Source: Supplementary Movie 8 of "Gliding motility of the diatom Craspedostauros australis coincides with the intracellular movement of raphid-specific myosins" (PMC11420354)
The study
The raphid diatom Craspedostauros australis glides on surfaces along a slit in its cell wall, the raphe. The authors tag actin and four myosins (CaMyo51A-D) with GFP, film them in living cells, and compare their behaviour inside the cell with the movement of the cell.

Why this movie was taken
It shows a cell expressing CaMyo51A-GFP, chosen as the slow-moving example in a set that also has a stationary cell and a cell going from stationary to gliding. Imaging is by TIRF microscopy, which lights up only what is close to the coverslip. Upper panel: composite of myosin-GFP (green) and chloroplast autofluorescence (magenta, used to track the cell). Lower panel: GFP channel alone (grey), registered by shifting and rotating each frame so that cell movement is subtracted; the image borders can therefore move. Frames are 100 ms apart; the printed clock runs from 0.0 to 20.0 s. Scale bar 5 µm.

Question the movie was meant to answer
How does the CaMyo51A-GFP signal behave over time inside a slow-moving cell, and does it relate to the cell's own movement?

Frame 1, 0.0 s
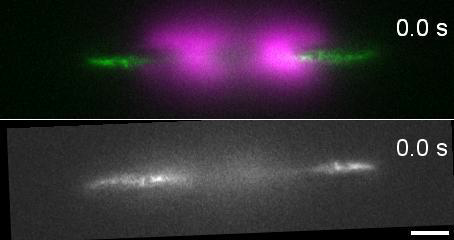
Craspedostauros australis is a pennate diatom enclosed in a rigid silica wall, so it cannot crawl by changing shape. It glides on adhesive mucilage strands secreted through the raphe. In the long-standing model, actin bundles lie just inside the membrane along the raphe, and myosins walking on them pull a membrane-spanning link to those strands. With the strands stuck to the surface, the cell should move opposite to the motors. CaMyo51A is a candidate motor, and the movie tests whether its movement inside the cell matches the cell's own travel, here in a slow glider.

At this moment CaMyo51A-GFP is concentrated in two narrow tracks along the cell's long axis, one toward each pole, as expected for myosin beneath the two raphe branches. Each track is uneven, with brighter patches that probably are clusters of motors; one lies beside a chloroplast. The chloroplast fluorescence forms two masses flanking the cell centre. Between the tracks only diffuse GFP remains, perhaps unbound or deeper myosin, or membrane lying farther from the coverslip near the break between the raphe branches.

The patch pattern suggests the registered view is turned roughly end for end relative to the composite, so directions must be compared by cell pole. One frame cannot show whether motors or cell are moving.

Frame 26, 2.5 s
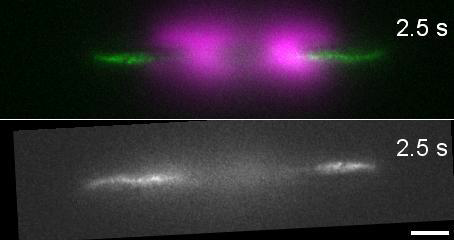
The cell has started to creep toward the pole with the longer CaMyo51A track, carrying chloroplasts and both tracks together by about 1 µm in 2.5 s, most of it in the second half. This averages about 0.4 µm/s and reaches about 0.55 µm/s by the end, slow next to the roughly 2 µm/s typical of this species (PMC13056149), so net traction is probably weak or poorly coordinated. The trailing half also swings sideways by nearly 0.4 µm from about 1.5 s while the leading track hardly shifts, as if the leading half were held more firmly.

With that travel subtracted, both myosin tracks keep their place and extent, as expected if they stay with the raphe branches. Their internal pattern does change: the patches in the longer track shift in brightness until the signal is more continuous, and the shorter track also becomes more even, its one clear spot fading in place. No patch can be followed steadily toward one pole. Motors may be binding and releasing, moving short distances, or shifting in depth within the TIRF field; these frames cannot separate them. So far the cell glides without a visible one-way sweep of CaMyo51A, which neither confirms nor excludes a role in force production.

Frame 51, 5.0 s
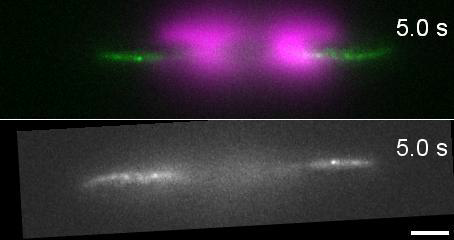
The cell keeps creeping toward the pole with the longer CaMyo51A track until about 3.6-3.8 s, covering roughly 0.5 µm, then nearly stalls. Halting advance of this kind is what one would expect if only a few adhesive links carry load, or if opposing pulls nearly cancel; neither is visible here. From about 4.4 s the chloroplasts shift sideways more than either myosin track, so the cell is probably rolling about its long axis. The trailing track dims by nearly a fifth while the leading one barely does, so the trailing raphe branch may be tilting away from the coverslip.

Inside the cell, CaMyo51A becomes more punctate. A compact spot appears in the trailing track at about 3.6 s, as the cell slows, and then travels. With cell travel subtracted, it moves 0.5-0.8 µm toward the cell centre by 5.0 s, starting near 0.5 µm/s and slowing, while the patches in the leading track do not shift with it. It is therefore a real movement of a motor cluster along the raphe branch, too local to be a registration error. Its direction is forward, the same as the cell's travel, not the rearward one the simple model predicts for motors that drive gliding. It may be walking on actin of the other polarity, or be carried by something else.

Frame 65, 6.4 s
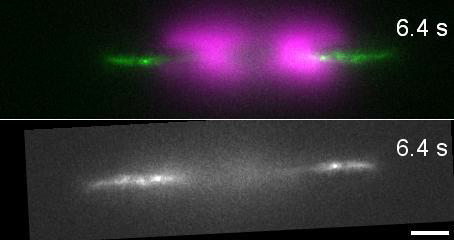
The cell stalls until about 5.8 s, still rolling, and then snaps back: within 0.2-0.3 s the chloroplasts jump sideways by about 0.9 µm, the trailing track by 0.5 µm and the leading track by 0.3 µm. Because the chloroplasts move farthest, this combines a roll of the cell body with a swing of its rear half, not a simple sideways step. The cell also resumes creeping toward the pole with the longer CaMyo51A track, advancing about 0.8 µm over the interval, mostly after the snap. Such a stall and slip would fit an adhesive link yielding, but the links are not visible.

As the cell snaps back, CaMyo51A brightens along its whole length: both tracks rise together between 5.8 and 6.5 s, the trailing one by about a third, while chloroplast fluorescence hardly changes. The patch beside the chloroplast and a second patch about 2 µm poleward, both weak during the stall, reappear at their old places in the same few frames. A raphe that tilted away from the coverslip and then returned into the TIRF field explains this better than motors rebinding. The spot in the trailing track stays put within the cell right through the snap, so its earlier centreward run has ended.

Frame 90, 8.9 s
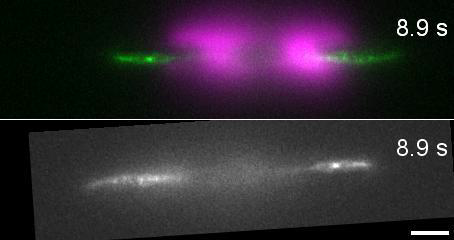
The cell keeps creeping toward the pole with the longer CaMyo51A track, carrying chloroplasts and both tracks forward by about 0.7 µm. It covers most of this before about 8.2 s, with one quicker advance near 7.4 s, then slows to under 0.2 µm/s. The trailing half swings sideways again by roughly 0.15 µm near 7.4 s while the leading track stays put, so traction still comes unevenly, probably through adhesive links that remain invisible.

Inside the cell, the prominent CaMyo51A patch in the leading track weakens without moving: the patch beside the chloroplast fluctuates from 6.8 s and by 8.9 s is no brighter than a chain of spots beside it. The second spot, about 2 µm poleward, flickers at its own place. Because the cell advances whether the patch is strong or weak, its brightness does not report traction. Motors may be unbinding or redistributing locally, or the raphe may be shifting slightly in the TIRF field.

The spot in the trailing track has now lasted about 5 s and, with cell travel subtracted, stays almost fixed, slipping rearward by at most 0.2 µm. Having run forward when it appeared, the cluster is now held in place or stalled.

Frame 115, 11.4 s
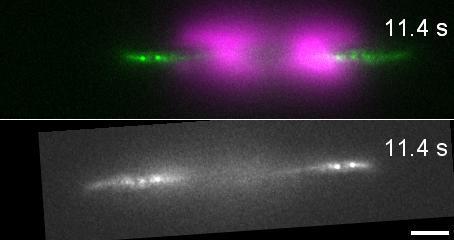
The cell keeps gliding toward the pole with the longer CaMyo51A track, covering about 1.3 µm. It creeps until about 10.6 s, then speeds up to about 0.9 µm/s. Traction still comes in bursts, probably as adhesive links engage and yield unseen.

CaMyo51A becomes more punctate in both tracks. In the leading track, the patch beside the chloroplast strengthens again from about 10.2-10.6 s and stays fixed within the cell as the cell accelerates. Both tracks and the chloroplasts brighten together by 11.4 s, so changing depth or illumination could account for much of this.

In the trailing track, a second spot emerges from the poleward signal at about 10.1 s and travels, as the first did. With cell travel subtracted, it moves about 0.7-0.8 µm toward the cell centre by 11.4 s, at up to about 0.7 µm/s, ending about 2 µm poleward of the older spot. The older spot meanwhile drifts slightly the other way, by about 0.2 µm. The new cluster therefore moves within the raphe branch on its own, and it moves forward just as the cell reaches its fastest glide. Motors pulling strands rearward should go the opposite way, so this run is hard to read as the stroke that drives the burst. No rearward sweep appears in either track.

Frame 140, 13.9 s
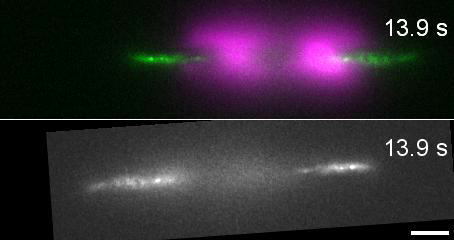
The cell glides about 1 µm further toward the pole with the longer CaMyo51A track, averaging about 0.4 µm/s. It moves faster until about 12.6 s, then slows, so the burst near 11 s was not sustained. The adhesive links probably still engage unevenly.

In the leading track, CaMyo51A changes in brightness at fixed places. The patch beside the chloroplast holds its position while a weaker spot about 2 µm poleward dims, reappears near the same place around 13.1-13.5 s and fades again. This fits motors repeatedly binding at preferred sites, perhaps along actin or near adhesion points, though small changes in TIRF depth remain possible.

In the trailing track, clusters move in opposite directions. The newer spot continues about 0.3 µm centreward until roughly 12.6-13 s, then stops and begins to slip back. From about 12.3 s a faint spot appears nearer the cell centre and travels the other way, about 0.5-0.6 µm toward the rear pole by 13.9 s. Between them the oldest spot weakens and broadens after about 13 s. Two-way movement in one raphe branch suggests motors on actin of mixed polarity, or clusters pulled by different partners. Only the faint spot moves rearward as the driving model predicts, and it does so while the cell is slowing.

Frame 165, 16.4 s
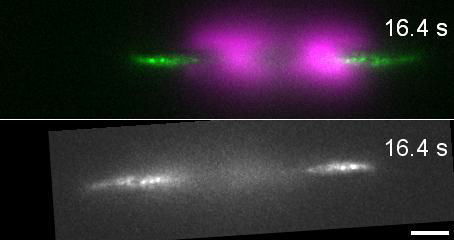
The cell nearly stops, advancing only about 0.3 µm toward the pole with the longer CaMyo51A track, most of it after about 15.2 s. The slowing that began near 12.6 s has thus become another stall. Adhesive strands may be holding the cell, or opposing pulls may cancel; neither is visible.

CaMyo51A stays active while the cell stalls. In the trailing track, the faint centreward spot keeps travelling toward the rear pole, at about 0.4 µm/s until roughly 15 s and then more slowly, another 0.7 µm in all. It moves rearward relative to the coverslip too, so it is not merely pinned to the surface while the cell passes over it. Motors can therefore run rearward here without the cell gaining speed, perhaps because this cluster is not coupled to an adhered strand. The other two spots in that track slip rearward by only 0.2-0.4 µm.

In the leading track, the spot beside the chloroplast holds its place, and another strengthens from about 15.2 s roughly 2 µm poleward, where one faded earlier; by 16.4 s spots form a chain between them. This return strengthens the case for preferred binding sites, although TIRF depth could still contribute. Because similar clustering accompanied faster gliding near 11 s, visible CaMyo51A clusters do not predict this cell's speed.

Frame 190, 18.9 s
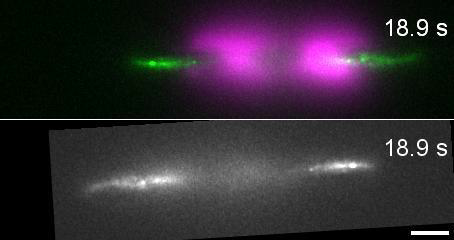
The cell has stalled: it advances less than 0.1 µm along its axis over 2.5 s, so the small advance before 16.4 s did not resume gliding. It pivots slightly instead. The trailing track swings sideways gradually by nearly 0.4 µm while the leading track stays put. Adhesion is probably firmer toward the leading half, leaving the rear freer to swing, though the strands are not visible.

Inside the stalled cell, CaMyo51A transport has nearly ceased. In the trailing track, the faint spot that travelled toward the rear pole has come almost to rest, moving at most another 0.2 µm, and stays visible as a separate point at the track's centreward end. The brightest spot, farther poleward, holds its place, while the weaker spots between them change in brightness and merge. In the leading track, two spots about 2 µm apart at the chloroplast edge hold their places, while the more poleward spots blend into a smoother line by 18.5-18.9 s. Local binding and release fits these changes, although the pivot could alter TIRF depth. Motor clusters thus persist without net cell movement, and the runs seen earlier have ended with the cell at rest.

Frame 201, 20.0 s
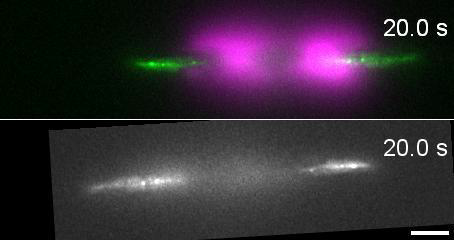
The cell stays stalled to the end, with no measurable advance; its rear half swings sideways by only another 0.1 µm. Adhesive strands probably hold it, or its motors' pulls balance; neither is visible.

CaMyo51A keeps rearranging locally. The leading track's two spots at the chloroplast edge vary in brightness but hold their places, about 2 µm apart. In the trailing track, the dominant spot persists while two weaker ones centreward of it become distinct near 19.3 s, then merge into a more continuous line by 20.0 s. The faint centreward spot stays where its run ended. The trailing track as a whole also brightens, perhaps because the raphe settles closer to the coverslip, but local binding and release is likelier for the spot-by-spot changes.

Over 20 s the cell crept roughly 5.7 µm in bursts. CaMyo51A showed no coordinated rearward sweep, yet three clusters in the trailing branch did travel about 0.6-1.5 µm each, two forward and one rearward, with no consistent relation to cell speed. Slow gliding may therefore need only a few engaged motors too faint to follow here, or may rely on other myosins.

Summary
*Craspedostauros australis* has a rigid silica wall and glides by pulling on mucilage strands secreted through its raphe. In the long-standing model, myosins walking on actin beneath the raphe pull these strands rearward, moving the cell forward. CaMyo51A-GFP stays in two narrow tracks, one toward each pole, probably beneath the two raphe branches.

The cell creeps toward the pole with the longer track, covering about 5.7 µm by 16.4 s. It advances in bursts: it nearly stalls from about 3.8 to 5.8 s while rolling, snaps back sideways and resumes, and approaches 0.9 µm/s near 11 s. It slows after about 12.6 s and makes almost no headway after 16.4 s, although its rear half pivots slowly by about 0.5 µm.

In the leading track, CaMyo51A spots flicker at nearly fixed places. In the trailing track, three clusters travel. One moves 0.5-0.8 µm centreward from 3.6 to 5.5 s, a second about 1 µm centreward from 10.1 to 12.6 s, and a faint third about 1.3 µm toward the rear pole from 12.3 to 16.5 s. All run at a few tenths of a micrometre per second, up to about 0.7, and then halt or drift slowly.

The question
CaMyo51A does move inside this slow cell, but not as one coordinated stream. With cell travel subtracted, individual clusters in one raphe branch run in both directions, two of them forward with the cell and one rearward, while the leading branch shows no comparable runs. Their timing does not follow speed: the first run begins as the cell slows, the second as it accelerates to its fastest, and the third continues into a stall. In the paper's smoothly gliding CaMyo51B-GFP cell (Supplementary Movie 4), by contrast, streaks sweep rearward along both branches.

This argues against a coordinated rearward sweep of CaMyo51A here, but does not exclude a role in force production. Later work on this species reports coordinated movement of three raphid-specific myosins during smooth gliding and opposing movements during pauses or very slow movement (PMC13056149). Single motors may be too faint to see, and one slow cell cannot show what CaMyo51A does during fast gliding.

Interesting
1. Clusters move both ways within one raphe branch; around 12.3-12.6 s one runs forward while another starts rearward, which registration error cannot produce. I am confident of the movement, not of its cause: mixed actin polarity, opposing partners or passive carriage would all fit. Two-colour imaging with actin and with CaMyo51B would test this.

2. During the stall the chloroplasts roll sideways and the trailing track dims by about a fifth; at 5.8-6.0 s the cell snaps back and both tracks brighten at once, while chloroplast fluorescence hardly changes. The trailing raphe branch probably tilted away from the coverslip and returned. Cells of this species are known to lift one raphe branch, and their stalls have been attributed to opposing motors or snapping strands (PMC13056149). Interference reflection imaged with myosin-GFP could show the contacts.

3. The leading track keeps a bright patch at the chloroplast edge and a flickering one about 2 µm poleward throughout. They may be preferred binding sites, but depth, and chloroplast bleed-through at the first, could contribute; an actin co-label and a membrane-GFP control would help. Confidence in a biological cause is moderate to low.

